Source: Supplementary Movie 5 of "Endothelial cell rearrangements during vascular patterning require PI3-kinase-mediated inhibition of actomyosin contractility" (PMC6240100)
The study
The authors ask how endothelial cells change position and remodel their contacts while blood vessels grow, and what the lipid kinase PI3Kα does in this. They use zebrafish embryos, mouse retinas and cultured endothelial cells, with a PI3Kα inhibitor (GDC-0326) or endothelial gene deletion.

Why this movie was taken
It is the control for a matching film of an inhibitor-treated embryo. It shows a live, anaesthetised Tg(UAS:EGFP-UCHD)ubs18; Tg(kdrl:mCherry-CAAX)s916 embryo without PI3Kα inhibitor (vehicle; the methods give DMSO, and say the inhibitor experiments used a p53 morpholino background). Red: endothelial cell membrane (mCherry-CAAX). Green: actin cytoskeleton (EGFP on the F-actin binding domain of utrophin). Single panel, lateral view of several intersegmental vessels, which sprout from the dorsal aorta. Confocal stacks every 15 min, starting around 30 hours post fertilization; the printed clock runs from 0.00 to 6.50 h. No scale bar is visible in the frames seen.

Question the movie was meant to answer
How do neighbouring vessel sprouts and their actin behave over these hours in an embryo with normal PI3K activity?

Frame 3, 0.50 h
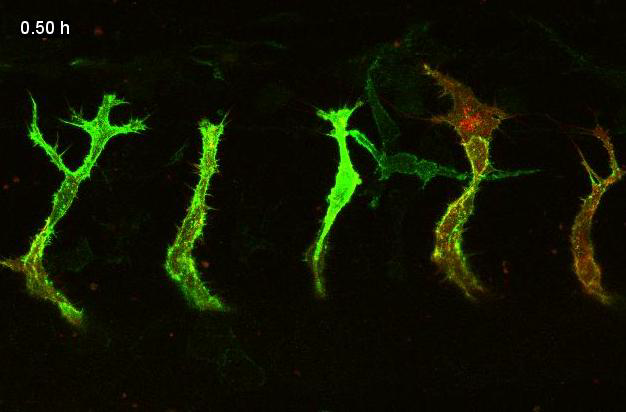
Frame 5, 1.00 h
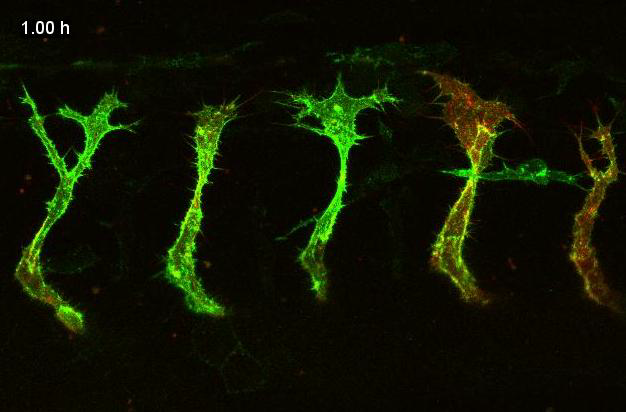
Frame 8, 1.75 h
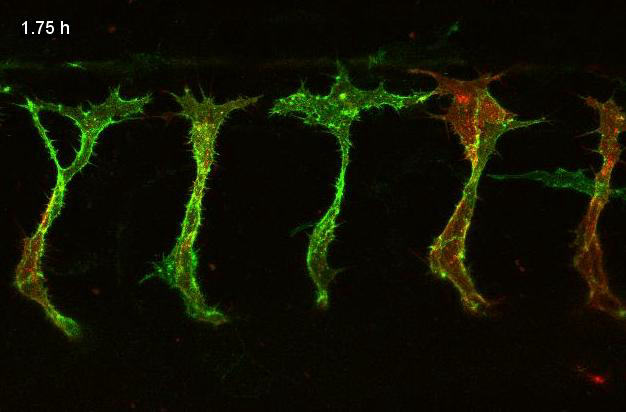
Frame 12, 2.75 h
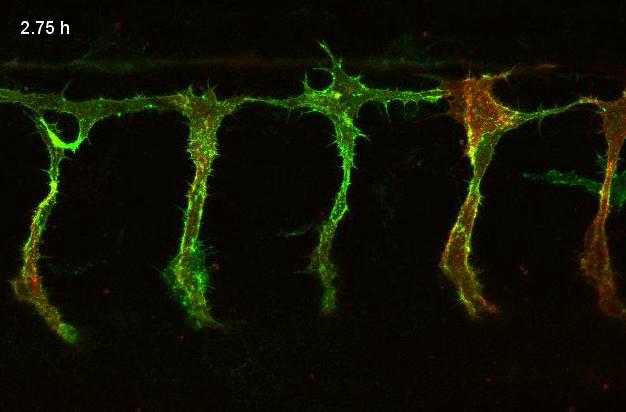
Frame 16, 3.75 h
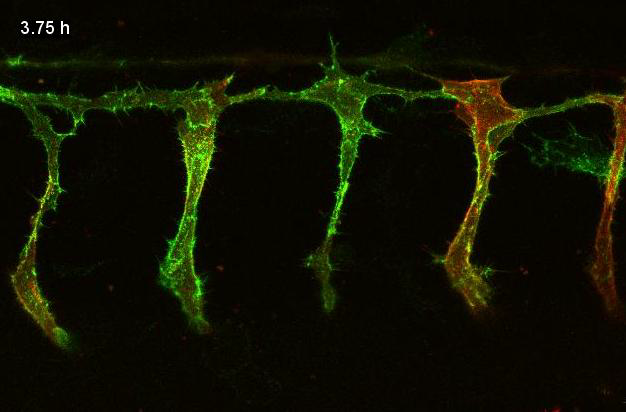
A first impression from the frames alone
One cell's arm may retract while another cell takes over its route to the dorsal vessel. Seen: one arm is smooth and actin-dense at 2.25 h. At 2.50 h the dense actin has a blunt, free-looking upper end and runs along the loop's ventral rim to the other arm, with only a thin tether left along the old route at 2.75 h. By 3.00 h a broad, dimmer arm occupies the old route and the dense actin has gathered under the opposite arm. The notes suggest contraction drawing the stalk dorsally. Inference: a handover also fits, in which one cell retracts its arm across the rim while the stalk cell spreads along the vacated path, keeping the connection. Such a contractile retraction in an embryo with active PI3K would be a useful baseline for a study of PI3Kα and rearrangement.

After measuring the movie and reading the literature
One vessel cell withdraws as another follows
In one forked vessel sprout of one living zebrafish embryo, a bright arm shortens around a loop and gathers on the other side while a dimmer sheet, probably a neighbouring cell, spreads up the same path, so that no break in the vessel is seen.

This is one event in one forked sprout of one control embryo. The tests that would settle it (single-cell or junction label, myosin, recoil, depth) cannot be run on this file. 

The sprout has two arms which, by 1.5 h, enclose a small loop. At 2.25 h the left arm is a smooth bright cord. At 2.50 h its upper end is blunt, joined upwards only by a thin tether. The bright body then shortens steadily round the ventral rim, from 503 pixels at 2.25 h to 75 at 3.50 h, and ends under the right arm. A kymograph around the loop shows one-way movement.

Meanwhile a dimmer, filopodia-bearing sheet comes up the same route. Brightness profiles show none at 2.25 h, a slight shoulder low on the arm at 2.50 h, a plateau beside the crescent higher up at 2.75 h, and a full-width arm at 3.00 h. The membrane channel alone shows the two shapes side by side. The route is unbroken in projection in 11 of 11 frames. Drift, repeated frames and global brightness do not explain this. One correction to the first reader: the crescent is a compacted cell process, bright in membrane too, not just actin.

The best reading is a handover: the leading cell withdraws one arm while its follower spreads along the route before it is empty (about 75%). That the shapes are two cells is inferred. Against certainty, the colour ratio does not separate the cells, the tether cannot be assigned, and one cell rearranging its contents remains possible (about 15%). A division just before, at 1.25-1.50 h, would supply the follower, but the narrow neck that suggested it is matched by necks elsewhere, so I leave it at even odds. 'Contractile' is untested.

The paper does not report the event. Fig. 3g crops the fork out of this movie, and its inhibitor half marks a failed contact between neighbouring tip cells. The supplements seen add nothing. The inhibitor movie has no fork, so nothing can be said about PI3Kα dependence.

The nearest known result is pruning, where a last cell lets go on one side and rejoins the opposite branch; there the branch vanishes. In rasip1 mutants one cell retracts while another spans the vessel. Left as new in the papers searched is the combination: a fork arm given up and its route taken over before it is vacated. That is a new case of a known kind, of modest interest, and worth counting in forked sprouts with a junction reporter at 1-2 minute intervals.

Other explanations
(a) One cell owns everything and shifts its contents across the rim while the arm re-spreads: about 15%. For: no break, no label, colour ratio inconclusive. Against: abutting shapes and opposite movements. 
(b) Two cells shared the arm from the start, and the upper slides off a thread the lower already had: a form of the handover, included in the 75%. For: double lines in the arm at frames 9-10. Against: the dim sheet is absent at frame 10 and advances later, but a thin thread could be hidden. 
(c) The crescent is a dividing or dying cell: about 6%. For: smooth bright bodies at frames 3 and 6 look alike. Against: it never splits or fragments and ends as a filopodia-bearing process. 
(d) Overlap of cells at different depths or a focus change: about 4%. Projection cannot exclude overlap; continuity over 6 frames argues against focus. 
(e) Drift, repeated frames, global gain: excluded as cause.

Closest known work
Nearest: PMC4401649 (opened), zebrafish pruning: the last cell resolves its connection on one side and rejoins the opposite branch. Same: one-sided withdrawal around a loop. Differs: later venous plexus, and the branch is lost, not re-occupied. 
PMC8380458 (opened): in rasip1 mutants a stalk cell detaches from the aorta and retracts dorsally, leaving one cell spanning the vessel. Same: one leaves, another keeps continuity. Differs: mutant, ventral end, no fork. 
PMC4401640 (opened): retraction and integration into neighbours in regression, including mosaic-labelled ISV cells. Differs: the segment is lost. 
PMC6119192 (opened): junction-based lamellipodia move cells over each other in ISV/DLAV with EGFP-UCHD; a candidate mechanism for the follower. 
PMC4610218 (opened): tip-cell mitosis with EGFP-UCHD; relevant to frames 6-7 only. 
PMC4961802, PMC4654812 (not opened): position exchange in sprouts. 
Left as new: only the combination of one fork arm withdrawn and the same route taken over before it is vacated, during DLAV formation in a control embryo.

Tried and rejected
Red/green ratio as a cell tag: inconclusive. Neck width as proof of division at frame 7: failed, since similar necks occur without division. Search for a second migrating crescent by compact bright area: none found. Movie 6 as comparison: no fork. Pure-actin accumulation: rejected, the membrane channel condenses too. Simple dim-pixel widths at y=125-130 of frame 12 include filopodia inside the loop, so the profiles were used instead.

